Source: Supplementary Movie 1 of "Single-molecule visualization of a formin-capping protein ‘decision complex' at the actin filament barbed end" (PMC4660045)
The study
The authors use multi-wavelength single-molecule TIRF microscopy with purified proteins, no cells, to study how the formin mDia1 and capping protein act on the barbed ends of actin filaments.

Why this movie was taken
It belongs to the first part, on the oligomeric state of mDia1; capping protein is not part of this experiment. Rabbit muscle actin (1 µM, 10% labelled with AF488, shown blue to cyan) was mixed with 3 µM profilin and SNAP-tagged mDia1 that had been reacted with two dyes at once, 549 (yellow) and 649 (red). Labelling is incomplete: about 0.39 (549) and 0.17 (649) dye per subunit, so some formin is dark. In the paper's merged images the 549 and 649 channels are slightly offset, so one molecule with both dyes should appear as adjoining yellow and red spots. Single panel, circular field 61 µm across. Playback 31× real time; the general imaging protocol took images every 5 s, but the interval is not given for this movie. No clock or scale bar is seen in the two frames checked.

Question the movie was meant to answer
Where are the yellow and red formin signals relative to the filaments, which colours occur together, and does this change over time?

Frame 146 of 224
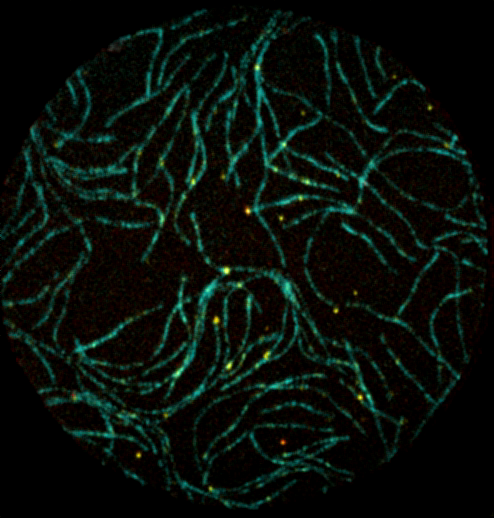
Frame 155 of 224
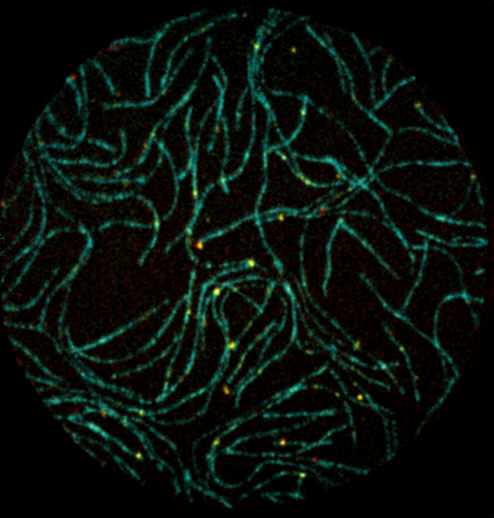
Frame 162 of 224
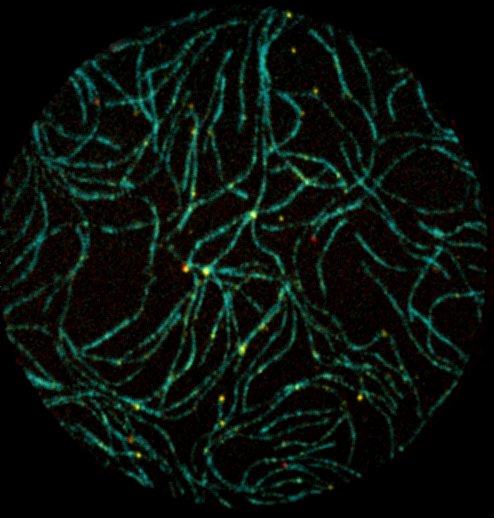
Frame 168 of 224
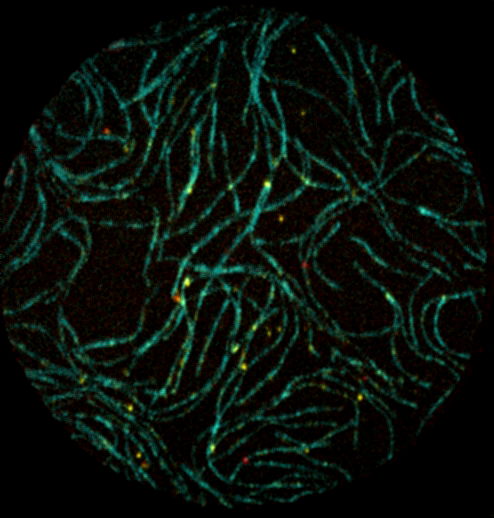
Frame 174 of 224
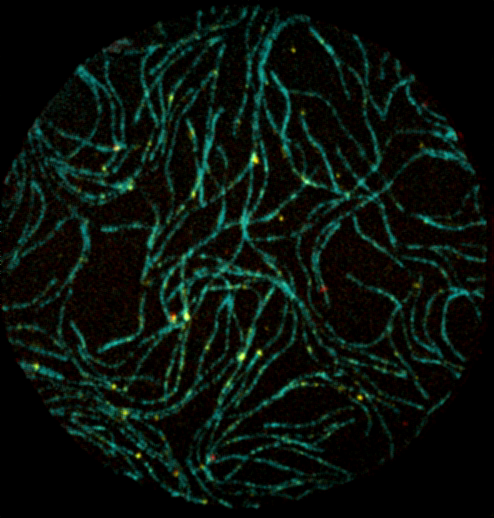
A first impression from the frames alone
549 signal of the two-dye tip dims partly while 649 persists, which a one-plus-one dimer should not do. Seen: at frames 146-155 the tip has strong 549 beside 649. At frames 162-174 and 201-204 it is mostly 649 with a weak 549 remnant, while its 549 neighbour stays bright. Logic: with one dye per SNAP tag, a two-dye dimer carries exactly one 549, so its loss should be all or none. Partial dimming would need more than one 549 at the tip (a higher oligomer or two complexes), loss of a 549 subunit, or an optical effect. A rise of the end out of the TIRF layer should dim both dyes. AF488 bleed-through or the neighbour's light could inflate the early 549 signal. Confidence is low to moderate, because I judged brightness by eye in merged images.

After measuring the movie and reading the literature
Fading of a formin dot probably follows position
One label on a growing filament's tip slowly loses part of its brightness while the other stays, but a neighbouring tip fades by the same fraction and most other tips fade as they move outward, so this is probably an optical effect and not loss of a formin subunit.

mDia1 acts as a dimer, and each SNAP-tagged subunit carries at most one dye. An end with both 549 and 649 should therefore hold one 549, lost all at once or not at all. The first reader saw such an end whose 549 seemed to fade partly, which would imply a larger assembly or subunit loss.

I followed this one end from frame 139 to 213 and separated the merged colours. The early part of the claim fails: median 549 is 122 at frames 146-155 and 114 at 162-174 (P=0.18). The late part is real: isolated frames fall from 96 at 180-190 to 67 at 209-213, while 649 does not fall. Over 53 isolated frames a slope fits slightly better than a step (BIC 300.0 against 303.5); the best step is to 0.70 of the starting level, neither half nor zero.

The 549-only tip beside it, said to stay bright, falls to 0.78 over the same interval, the two-dye end to 0.77. Their ratio is 0.58, then 0.60 (P=0.76). Leaving this pair out, 18 of 24 moving 549 tracks dim outward or brighten inward (P=0.023); 6 do the reverse. An immobile spot is constant for 160 frames, so general fading in time is unlikely.

Two effects add to the impression. 549/649 registration changes across the field, leaving yellow up to 3 px from red at lower left. And the end crosses actin or meets its neighbour, which inflates 549.

The cause is untested. There is no illumination calibration, and my brightness field is too uncertain to test it. Only five 649 tracks could be scored; all three outward ones dim, so I cannot show that 549 alone falls with position, and this end's steady 649 is unexplained by position alone. Crosstalk and clipping may mask a 649 fall, or the bundle may lift. The early rise (73-86 to 121, frames 139-147) and the higher ratio at 166-177 (0.70) are also unexplained.

The paper says colours at ends did not change and shows no trace for a two-dye end; its movies are filtered, its measurements were not. An authors' 549-mDia1 trace itself wanders before abrupt loss. Uneven TIRF illumination is a known source of miscounting, and mDia1 bleaches in one or two steps elsewhere. The finding is best read as an optical artefact; it gives no reason to doubt the dimer.

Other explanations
Loss of one of two or more 549 subunits (higher oligomer or two complexes): about 5%. For: tip/neighbour ratio is 0.70±0.05 at 166-177 and 0.58±0.02 at 180-190; a step at frame 187 is within 3.5 BIC of the linear fit. Against: the step ratio is 0.70, not 0.5; the neighbour falls too; the ratio is constant from 180 on. With one 549 only complete loss is possible, and none occurs through frame 213.
Rise out of the TIRF layer as main cause: about 8%. It can be shared by two tips on one bundle and can dim 549 more than 649, since 633 nm penetrates further (established optics). Not tested; it would explain a steady 649 better than field position alone, and may explain the early rise.
AF488 bleed-through or neighbour light as main cause: about 6%. Merged frames 178-179, 191-192 and 195 are inflated, but isolated frames still decline.
549 photobleaching of a single dye: about 1%; it is all-or-none.

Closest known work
Nearest: PMC6426843 (opened, passages): Gaussian TIRF illumination gives nearly threefold intensity variation across the field and biases single-molecule quantification; same kind of artefact, on DNA-PAINT, not formins.
PMC4660045 (source, opened): same movie; colours unchanged and dimer statistics; no intensity against position for this tip.
PMC10326068 (opened, passages): 649-mDia1 mostly bleaches in one or two steps, consistent with a dimer; different experiment.
PMC4660058 (seen only as a search abstract): formin and CP together at barbed ends.
What is left as new: nothing biological; only that this tip's dimming is shared by its neighbour.

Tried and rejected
Two-Gaussian fits of tip plus neighbour: merged frames fit badly, not used. Grid map of spot brightness: mixes one- and two-dye molecules. Early-frame background as illumination map: clipped by background subtraction. Quadratic brightness field: intervals too wide. Movie 2 tracks: near threshold. 649 tracks against position: only 5, inconclusive. Adverse results kept in the report: 6 of 24 contrary 549 tracks, 3 of 3 outward 649 tracks dimming, step against slope undecided by BIC, early rise unexplained, ratio 0.70 before frame 178. Automatic tracks may join different molecules, and ratios such as 0.42 or 1.97 may be such joins; three 549 tracks (27-65, 66-80, 137-150) have strong 649 beside them. Duplicate frames: none.

